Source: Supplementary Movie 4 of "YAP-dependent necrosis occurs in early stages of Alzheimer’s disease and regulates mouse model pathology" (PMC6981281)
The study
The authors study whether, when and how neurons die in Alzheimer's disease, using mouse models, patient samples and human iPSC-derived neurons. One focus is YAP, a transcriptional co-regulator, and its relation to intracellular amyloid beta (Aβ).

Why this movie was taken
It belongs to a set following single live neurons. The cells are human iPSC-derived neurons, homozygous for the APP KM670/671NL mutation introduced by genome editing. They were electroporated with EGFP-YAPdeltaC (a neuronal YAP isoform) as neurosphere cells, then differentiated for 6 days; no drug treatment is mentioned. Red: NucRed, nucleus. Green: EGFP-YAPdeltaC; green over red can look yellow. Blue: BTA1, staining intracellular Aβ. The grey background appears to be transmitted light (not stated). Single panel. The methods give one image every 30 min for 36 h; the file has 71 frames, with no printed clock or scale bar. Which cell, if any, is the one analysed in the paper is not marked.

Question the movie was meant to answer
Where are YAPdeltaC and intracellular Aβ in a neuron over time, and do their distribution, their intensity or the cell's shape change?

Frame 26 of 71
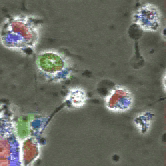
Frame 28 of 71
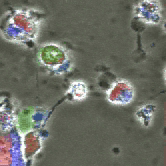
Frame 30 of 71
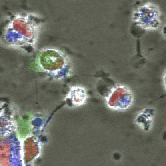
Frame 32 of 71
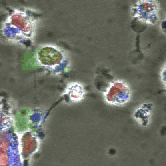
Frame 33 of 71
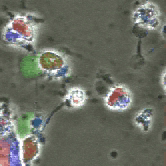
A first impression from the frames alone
The nucleus loses YAPdeltaC over hours, starting about when the protrusion opens. Frames show the nucleus passing from EGFP-dominated to mixed to NucRed-dominated while the balloon stays EGFP-rich and intact. The slow loss precedes rupture by many hours, so it is not simply leakage from a dead cell. Inference: net export, lost nuclear retention, or passive redistribution into a growing cytoplasmic volume. The movie cannot say whether loss drives swelling or follows it.

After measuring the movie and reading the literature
Dying neuron's nucleus empties YAP as balloon grows
In 4 of 4 measured dying human neurons, tagged YAPdeltaC faded from the nucleus over hours while a green balloon swelled beside it and before any balloon burst, but the paper already shows this very cell and plots the fading, and the cause is untested.

No control movie tests the cause: there is no EGFP-alone, photoactivated, export-blocked or non-ballooning EGFP-YAPdeltaC neuron. What follows is therefore an observation with an inferred mechanism.

The observation is real. In the second neuron the nucleus goes from green to red between about frames 26 and 55 while a green balloon grows beside it. Nuclear green falls from 46 at frame 27 to 4-10 at frames 47-59; NucRed rises meanwhile and the balloon holds its brightness to about frame 45, so late focus loss and bleaching do not explain it. Sudden leakage comes at frame 61, when the nucleus is nearly empty. The balloon is intact in outline but loses about half its green over frames 40-60.

The start is less certain. Raw green halves by frame 26, but NucRed falls with it as the cell rounds up. The green share falls clearly after frame 30 by two masks, though they disagree before then.

Nuclear loss with a balloon present occurs in 4 of 4 quantified cells in three movies. Only one balloon ruptures in the record. Onset is compatible with balloon opening in 3 of 4; in Movie 6 the fall begins 1-3 frames before the bud is clear. A fifth cell looks similar but was not measured.

The likeliest reading is lost nuclear retention or barrier function as ballooning necrosis begins, with soluble protein collecting in the balloon (inference, about 0.5). Several measurements weigh against it or leave it open: the balloon gains about three times the green that the nucleus loses, green overlaps BTA1 before opening, and the paper's TEAD reporter falls 8 hours before ballooning (Fig. 6e). These favour some earlier sequestration, as the authors propose. Pure dilution fits poorly, since all four nuclei end far below their balloons, but a display floor weakens that test. The first reader was right that the movie cannot order cause and effect.

The paper already reports this. Fig. 8b is this cell; the text says YAPdeltaC leaves the nucleus, shifts to the protrusion and is released by rupture; Fig. 8c plots nuclear YAPdeltaC for three cells aligned to ballooning, falling over hours from about 0 h. The nearest independent work shows leaky nuclear pores in App knock-in neurons (PMC11936419). Nothing is left as new except emphasis on timing, and the hour labels of Fig. 8b do not match the movie at 30 minutes per frame. True, repeated, published: scored low.

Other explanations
1) Paper's account: Abeta sequesters YAP out of the nucleus, then YAP shifts to the ballooned ER. For: BTA1 rises before nuclear loss in Fig. 8c; green overlaps BTA1 at f20-24; TEAD reporter falls 8 h before ballooning (Fig. 6e). Against it as cause of the late loss: the Fig. 8c nuclear curves stay mostly near plateau until about 0 h, and most visible late green is in the BTA1-free balloon. About 0.25.
2) Regulated nuclear export: fits near-complete emptying; untested. About 0.12.
3) Pure passive dilution: predicts nucleus and balloon converging, whereas in 4 of 4 cells the nucleus ends far below the balloon (about 5 v 30, 5 v 30, 0 v 66, 3 v 60). A display floor, thickness and focus weaken this test. About 0.08.
4) Bleaching, focus or display as the whole cause: against, NucRed holds or rises and the balloon stays bright. It probably explains part of the f20-26 fall. About 0.05.

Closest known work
Nearest is the source, PMC6981281 (opened): same cell, same measurement. Nothing is new in the observation; what is left is only emphasis on timing, and that timing is already in its Fig. 8c. PMC11936419 (opened by keyword passages): App knock-in mouse neurons have leaky nuclear pores and NLS-4xEGFP moves from nucleus to cytoplasm; same kind of barrier loss with Abeta, but FRAP, no YAP, no balloon. PMC5341362 (opened by keyword passages): lower nuclear YAP/YAPdeltaC in Huntington's disease TRIAD, fixed tissue. PMC11012149 (opened by keyword passages, review): nuclear YAP reduction as a TRIAD criterion. PMC5690623 (opened by keyword passages): excitotoxic necrosis scored by nuclear dye and PI, no nuclear protein loss. PMC8251586, PMC7184752: search abstracts only.

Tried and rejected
Bleaching (balloon stays bright while the nucleus fades), focus loss for the late phase (NucRed rises), saturation (almost none), leakage at rupture (nucleus nearly empty before f61). My earlier statement that onset is tied to balloon opening in every cell was withdrawn after a check: Movie 6 starts slightly earlier, and rounding makes the ratio unreliable (Movie 5 dips to 0.57-0.60 at f10-12 and recovers to 0.73 at f13; the second cell's ratio before f30 depends on the mask). Dilution is disfavoured, not excluded. Integrated green as mass balance did not close and is unreliable in a 2D overlay. Fig. 8c curves were not assigned to movies, as no key is given.

